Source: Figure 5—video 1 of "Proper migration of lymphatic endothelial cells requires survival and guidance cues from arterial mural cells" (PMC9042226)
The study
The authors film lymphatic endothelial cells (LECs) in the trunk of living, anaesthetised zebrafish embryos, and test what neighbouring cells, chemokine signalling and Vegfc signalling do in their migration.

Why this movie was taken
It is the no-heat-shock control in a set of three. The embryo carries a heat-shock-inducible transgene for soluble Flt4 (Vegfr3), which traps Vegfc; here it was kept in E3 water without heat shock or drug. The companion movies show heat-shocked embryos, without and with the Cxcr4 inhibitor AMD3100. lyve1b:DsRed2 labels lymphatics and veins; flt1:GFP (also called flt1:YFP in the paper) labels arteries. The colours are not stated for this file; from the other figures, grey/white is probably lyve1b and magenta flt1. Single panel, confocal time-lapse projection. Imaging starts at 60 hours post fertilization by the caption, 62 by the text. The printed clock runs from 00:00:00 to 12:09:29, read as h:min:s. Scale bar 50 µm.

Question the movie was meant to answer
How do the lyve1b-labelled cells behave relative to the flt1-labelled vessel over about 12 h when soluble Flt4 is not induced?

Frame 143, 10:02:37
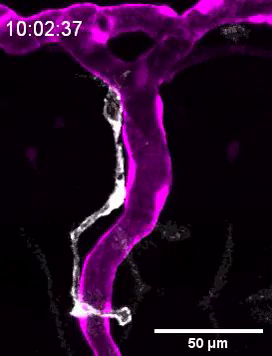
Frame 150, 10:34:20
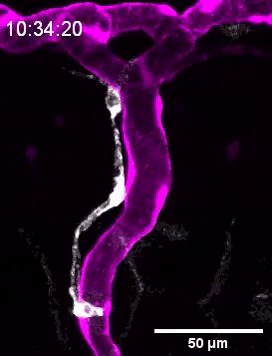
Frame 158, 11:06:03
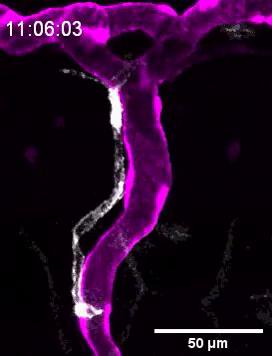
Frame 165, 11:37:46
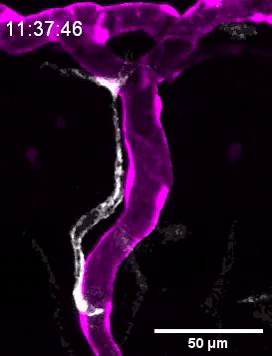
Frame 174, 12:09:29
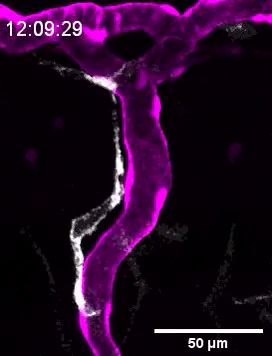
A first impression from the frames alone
The base starts to climb only after the front body leaves; a gap opens behind a possible leader. Seen: the base held the myoseptum for about 11 h. After the front body rounded the junction, the base stretched dorsally, the crossbar thinned, a swelling formed above the bend and the link became dotted with an apparent gap at 12:09. Inference: this may be a leader and follower separating, with follower climbing triggered by lost contact, changed tension or vacated track. One stretched cell with a faint tether and a delayed rear also fits.

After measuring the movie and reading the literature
Rear lymphatic cell body moves after the front
In one fish embryo the rear of a lymphatic sprout stayed at its starting line for about 10.5 hours and then emptied upward as the front body jumped ahead, but the 'gap' behind the front is one dim time point and is not reliable evidence that two cells separated.

Lymphatic endothelial cells leave the zebrafish horizontal myoseptum and climb arteries. The first reader saw the rear of one sprout hold its place until the front had gone, then climb while a gap opened, and suggested that losing contact with a leader releases a follower. The tests this needs (counting cells, marking junctions, cutting off the leader) cannot be run on this film.

The late emptying of the base is seen, in one sprout. Myoseptum signal falls from 576 at 10:02 to 266 at 12:09 while the shaft above fills from 113 to 286, and the crossbar shrinks from 29 to 11 µm. But the base had already lost its left arm and about half its signal, with dips as large as the first late ones. Only 24 distinct time points exist, so the stated window is three images.

The order needs correcting. The body at the bend reaches the upper shaft between 10:34 and 11:06, and the lower shaft begins to fill in that interval. The front rounds the junction at 11:38 and the gap appears at 12:09, too late to be the trigger. The gap is two dark stretches of about 3 and 1 µm at one time point, in a display clipped to black; the paper's 12 h panel looks continuous.

Comparison movies agree only in part. In Figure 4-video 9 a leading nuclear signal reaches the dorsal turn near 5 h, then another rises from the myoseptum while the base falls and the lower strand fills; but the base was already falling, and the nuclear label also marks arteries. In Figure 1-video 6 the base stretches up an hour or more after a body passes the bend, yet its own signal does not fall. In Figure 1-video 5 the base dips but the shaft empties. So the full pattern is in 1 of 3, and a lasting break in 0 of 3.

My reading is ordinary multi-cell sprouting with a stretched, dim link (about 65%). One elongated cell with a late rear is a serious alternative (about 30%); release by lost contact is unlikely (about 5%). Tension or a vacated track remains possible but untested.

The paper shows this embryo in Figure 5B and tracks nuclei in Figure 4H-I; no discussion of rear release was found in the passages read. The nearest other paper opened, PMC6516831, covers an earlier stage. Only the timing of rear release in one sprout is left as new. Aligning single-nucleus tracks from many sprouts to the leader's jump would test it.

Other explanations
1. One stretched cell, nucleus moving forward, rear retracting late (about 30%). For: strand continuous through 11:38; a late rear with a thin tether is expected; Figure 5F allows one LEC. Against: the nuclear-labelled strand of similar shape seems to hold several nuclei (1 sprout), and the base is bright and body-like.
2. True leader-follower separation with climbing triggered by lost contact (about 5%). For: disconnected at the display threshold at 12:09. Against: base emptying begins about 1-1.5 h before the gap; Figure 5B looks continuous; faint links reappear in Figure 1-video 6; no lasting break in 0 of 3 movies.
3. Gap as display or dimming artefact (about 80%, for the gap alone). For: background clipped to 0, faint beads between the two dark stretches, saturated share of strand pixels down from about 20% to 5%. Against: a fall from 29 to 4 in one interval could be real thinning or leaving the imaged stack.
4. Released tension, vacated track or a common cue (open, untested). Front jump and base emptying share one interval, but one event at 31.7 min sampling gives no direction, and 2 of 3 comparison movies do not show the full pattern.

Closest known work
Nearest, opened: PMC9042226 (source). Same: this embryo in Figure 5B, and nuclei leaving the HM along arteries tracked in Figure 4H-I. Differs: does not relate rear departure to front departure; only that timing, in one sprout, is left as new.
PMC6516831 (opened in passages): nuclear and lyve1b time-lapse of PL formation and single-PL tracking. Same lineage and markers; differs: mainly PCV-to-HM stage, no front/base timing found.
PMC9129880 and PMC4893160 (trunk neural crest leader/follower; search results only, not opened): leaders direct followers, in another cell type.
Six searches returned no paper on contact-gated departure of trailing trunk LECs; this covers titles and abstracts of open papers only.

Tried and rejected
Drift: too small to redistribute signal, but large enough to make the 5 um edge shift weak. Frame count as replication: rejected, frames repeat 7-8 times. Visible gap as cause of climbing: rejected on order. Figure 5-video 2 as a control for separation: uninformative, the cell never climbs and rounds up. Bleaching via an autofluorescent patch: the region held almost no signal, not informative, so bleaching or a reporter dimming is not excluded for the gap. Single-nucleus tracking in Figure 4-video 9 was not done; only a row-summed map.

